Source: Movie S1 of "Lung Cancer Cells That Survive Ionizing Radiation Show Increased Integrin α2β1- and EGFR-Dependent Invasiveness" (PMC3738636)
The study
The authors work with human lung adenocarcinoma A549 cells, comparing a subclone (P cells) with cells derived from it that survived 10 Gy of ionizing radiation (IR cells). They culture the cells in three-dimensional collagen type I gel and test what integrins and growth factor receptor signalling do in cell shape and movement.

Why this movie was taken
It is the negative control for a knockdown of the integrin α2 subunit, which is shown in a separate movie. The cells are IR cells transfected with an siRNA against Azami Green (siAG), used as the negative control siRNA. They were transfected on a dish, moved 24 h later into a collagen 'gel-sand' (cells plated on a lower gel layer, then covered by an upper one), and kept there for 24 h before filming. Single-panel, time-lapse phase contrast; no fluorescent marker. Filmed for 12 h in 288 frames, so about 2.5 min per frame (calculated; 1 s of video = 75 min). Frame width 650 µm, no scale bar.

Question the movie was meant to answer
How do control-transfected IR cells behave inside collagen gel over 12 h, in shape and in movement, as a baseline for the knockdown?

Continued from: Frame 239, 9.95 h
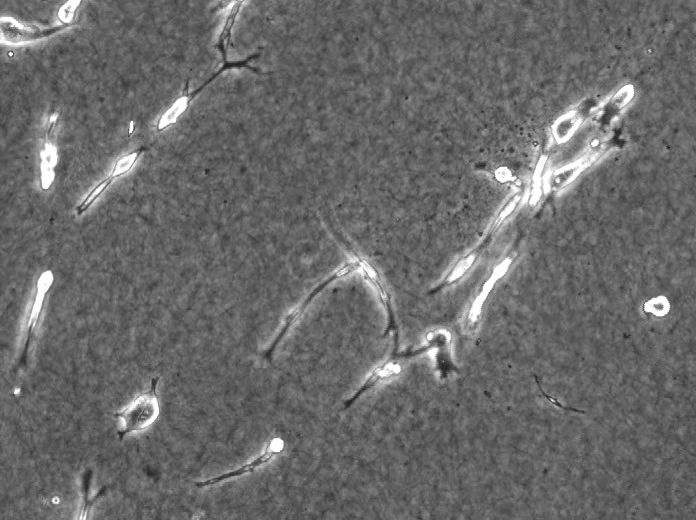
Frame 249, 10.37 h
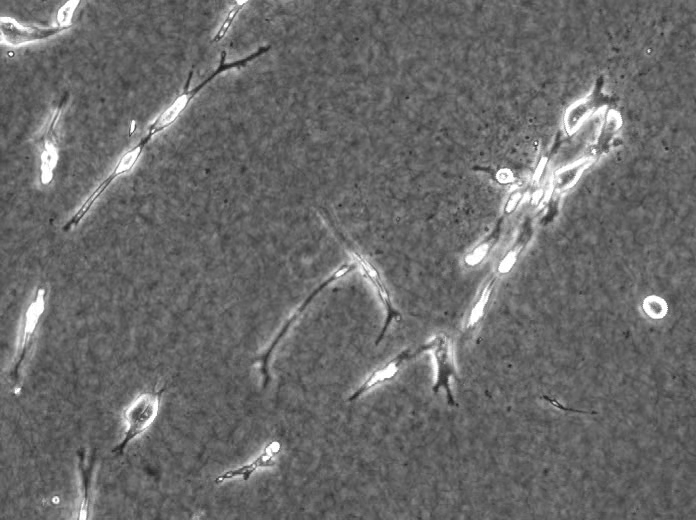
The control IR cells rebuild some strands while others come apart, so re-linking is as routine as release. The upper left pair rejoins as the lower cell lengthens its far arm by about 20 µm; after 10.29 h the upper cell loses its outer neighbour but keeps its fork and extends one prong.

In the upper right strand, the cell I called one isolated spindle narrows at mid-length from about 10.03 h and shows two bodies by 10.29 h. It is probably two aligned cells, and the upper one's ruffled end nearly closes the gap to the strand. Beside it, a neighbour drops its lower arm between 10.24 and 10.29 h, rounds at the freed end and is drawn up towards its surviving hold. The uppermost cell, freed of its outer anchor, moves a further 15 µm or so and comes to lie against the smooth cell, which sends a fresh process outward from about 10.1 h.

The V-shaped cell parts from the central cluster by about 10.16 h, then grows a fresh prong. The cluster's curled cell flattens behind a foot lengthening roughly 30 µm, probably actin-driven. The fragment withdraws one process and extends the other, while the lower spindle cell shortens and becomes lobed after 10.24 h.

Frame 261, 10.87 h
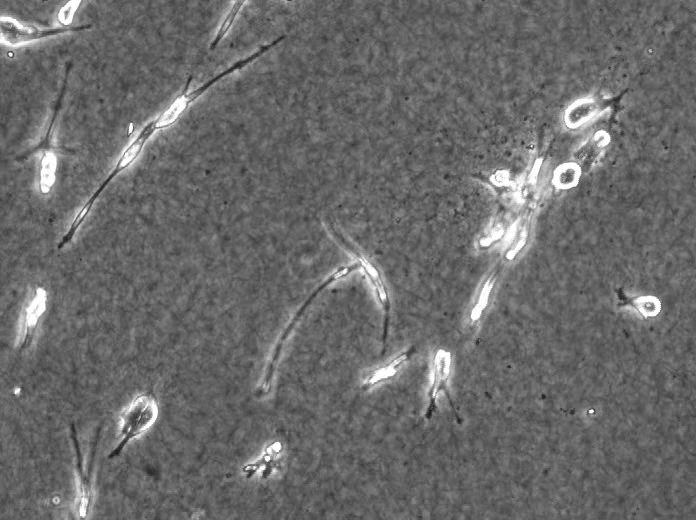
The control IR cells keep one half of the grip cycle, extension or release, running ahead of body movement. The upper left pair stays joined while its outer ends grow apart: the upper cell resolves its fork into one arm, and each tip gains about 18 µm while the bodies hardly shift, probably because both grips hold. The far-right cell ends its rounding with a one-sided process from about 10.54 h, forked and roughly 25 µm long, so rounding did not destroy its ability to polarise.

Release is local. The central cluster parts between 10.54 and 10.62 h, confirming two cells. One strand cell loses its lower hold and rounds after 10.79 h, just as the far-left lower cell withdraws about 40 µm.

The fragment collapses into a particle a few micrometres wide by 10.79 h, favouring an anucleate piece over an out-of-plane cell. The smooth cell and the uppermost strand cell, pressed together before, separate again by about 10.6 h, so that contact too was brief.

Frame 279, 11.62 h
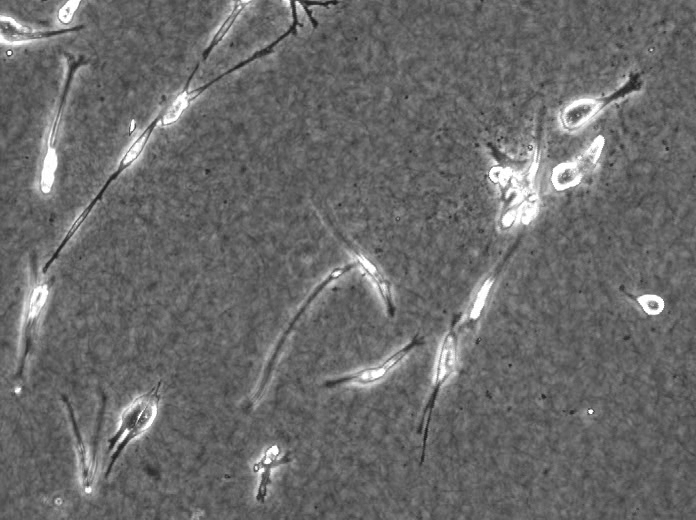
The control IR cells are largely in a re-polarising phase: cells freed by broken contacts rebuild grip, and some nearly link up again. Of the two parted cluster cells, one grows an arm of roughly 35 µm from the end that had lacked one, mostly after 11.25 h. The other resolves its forked foot into a single long arm by about 11.37 h, then extends its opposite end to within a few micrometres of the lowest strand cell by 11.62 h. Probably actin assembly concentrates in the best-anchored branch.

At upper left, a cell above extends down to the pair while the pair's lower arm gains about 24 µm, nearly meeting the far-left lower cell. That cell regrows its withdrawn lower arm along much the same line, as it would if aligned collagen still offered the easiest path. The forked lower left cell advances both prongs and its rear by about 25 µm, achieving net migration.

Grip still fails locally: the V-shaped cell drops its lower right arm around 11.3 h, and the far-right cell loses its fork, so its regained polarity was brief.

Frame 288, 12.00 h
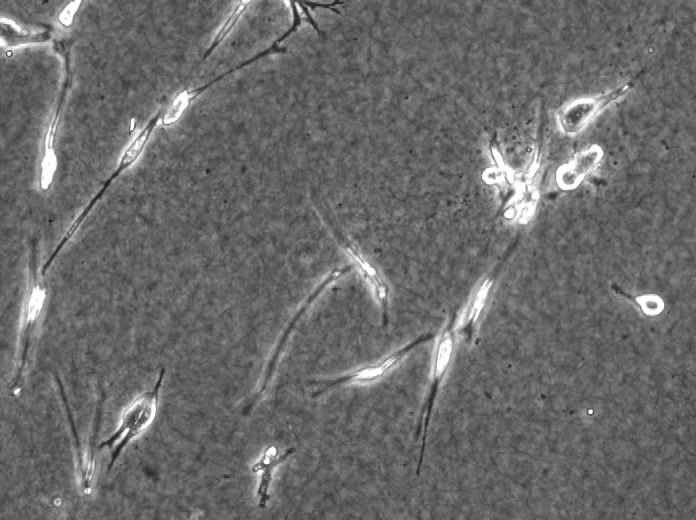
The control IR cells end the film still searching, gripping and releasing, with no sign of settling into a fixed shape. The curled former cluster cell lengthens both ends by about 10–15 µm and closes the last gap to the lowest strand cell by about 11.7 h. Its former partner's arm reaches it again by about 11.96 h, so cells that parted more than an hour earlier meet in a new arrangement. At far left, the upper cell's splayed tip meets its neighbours around 11.79 h and condenses, while one neighbour withdraws about 25 µm of process to the meeting point.

Release continues too: the cell beside the upper strand loses its broad front between 11.75 and 11.79 h, leaving a thin process and thread, probably because adhesion failed at the tip. The two-lobed body below it sprouts a dark process from 11.79 h.

As a baseline, these cells keep long, mesenchymal-like processes for 12 h, remodel them within minutes and move their bodies only intermittently. α2's contribution must come from the knockdown.

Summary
The control IR cells move through collagen by a repeated grip cycle: they extend a process, hold, contract, and release or re-anchor. Actin assembly, α2β1 adhesion and myosin II contraction are the probable machinery, known from other work and not visible here. At 0 h most cells are already elongated, with long, often forked processes, and some lie in a strand nearly 400 µm long. Over 12 h, processes grow over tens of minutes but can retract tens of micrometres within 5 min, as between 1.30 and 1.38 h, suggesting tension. Bodies move only intermittently: the smooth cell flows about 25 µm towards its process by 6.19 h, and again after its rear contact fails, by 7.86 h. The far-right cell drains along its one holding branch between about 2.6 and 6.1 h, shifting its body roughly 50 µm. Contacts break and re-form throughout, with clustered losses at 9.16–9.37 h and 9.74–9.87 h, then rebuilding by 12 h. Rounding is often reversible, though the far-right cell, once compact, repeatedly fails to keep its processes. One cell on the left probably divides: it cleaves between 0.33 and 0.42 h, and the bridge between its daughters breaks by 1.76 h.

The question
In collagen, control-transfected IR cells are mostly elongated and mesenchymal-like, with long processes that they constantly remodel, and they move in short, interrupted steps. A rounded minority persists. The movie answers clearly on shape: elongated cells are present at 0, 3.93, 6.19, 9.53 and 12.00 h, although individuals change form. It answers only partly on movement, because overlapping cells, uncertain identities and focal drift prevent reliable speeds; each image also appears in two consecutive frames, so events are timed only to about 5 min. The lower left cell barely leaves its place over 12 h, whereas the strand is extensively rearranged. This movie alone shows neither what α2 contributes nor how IR cells differ from P cells. Beside it, untreated IR cells at the start of the antibody movie (Movie S3) look similar, whereas most cells in the α2 knockdown movie (Movie S2) stay round with few, mostly short processes. The contrast is one field each, but it suggests that α2 supports the elongated, protrusive state.

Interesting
1. A fragment left when the central cluster's arm tore (6.82–6.94 h) apparently spans about 50 µm with two thin processes at 9.53 h, then collapses by 10.79 h. It may be an anucleate piece with working actin. Confidence is moderate; nuclear and LifeAct labels would test this.

2. Losing one end is often followed by release at the other, as in the lower spindle by 9.37 h. Contractile load may shift to the remaining anchor. Confidence is low to moderate, since other anchors hold after similar losses. Laser-cutting one process, with traction imaging and a myosin II inhibitor, would test it.

3. The daughters of the probable division crawl apart within an hour, and their bridge thins and breaks 1.3 h after cleavage. Traction can drive abscission in human fibroblasts [PMC5823655], so grip on collagen may help to finish division here. Confidence is low, from one event; DNA and midbody labels, with and without α2, would test it.

4. Cells repeatedly rejoin neighbours in line, as at upper left by 10.37 h. Aligned collagen may preserve a track. Confidence is low, because cell-surface contact or chance could explain it. Collagen reflection imaging, with cadherin labelling and measured reuse of old paths, would separate these.

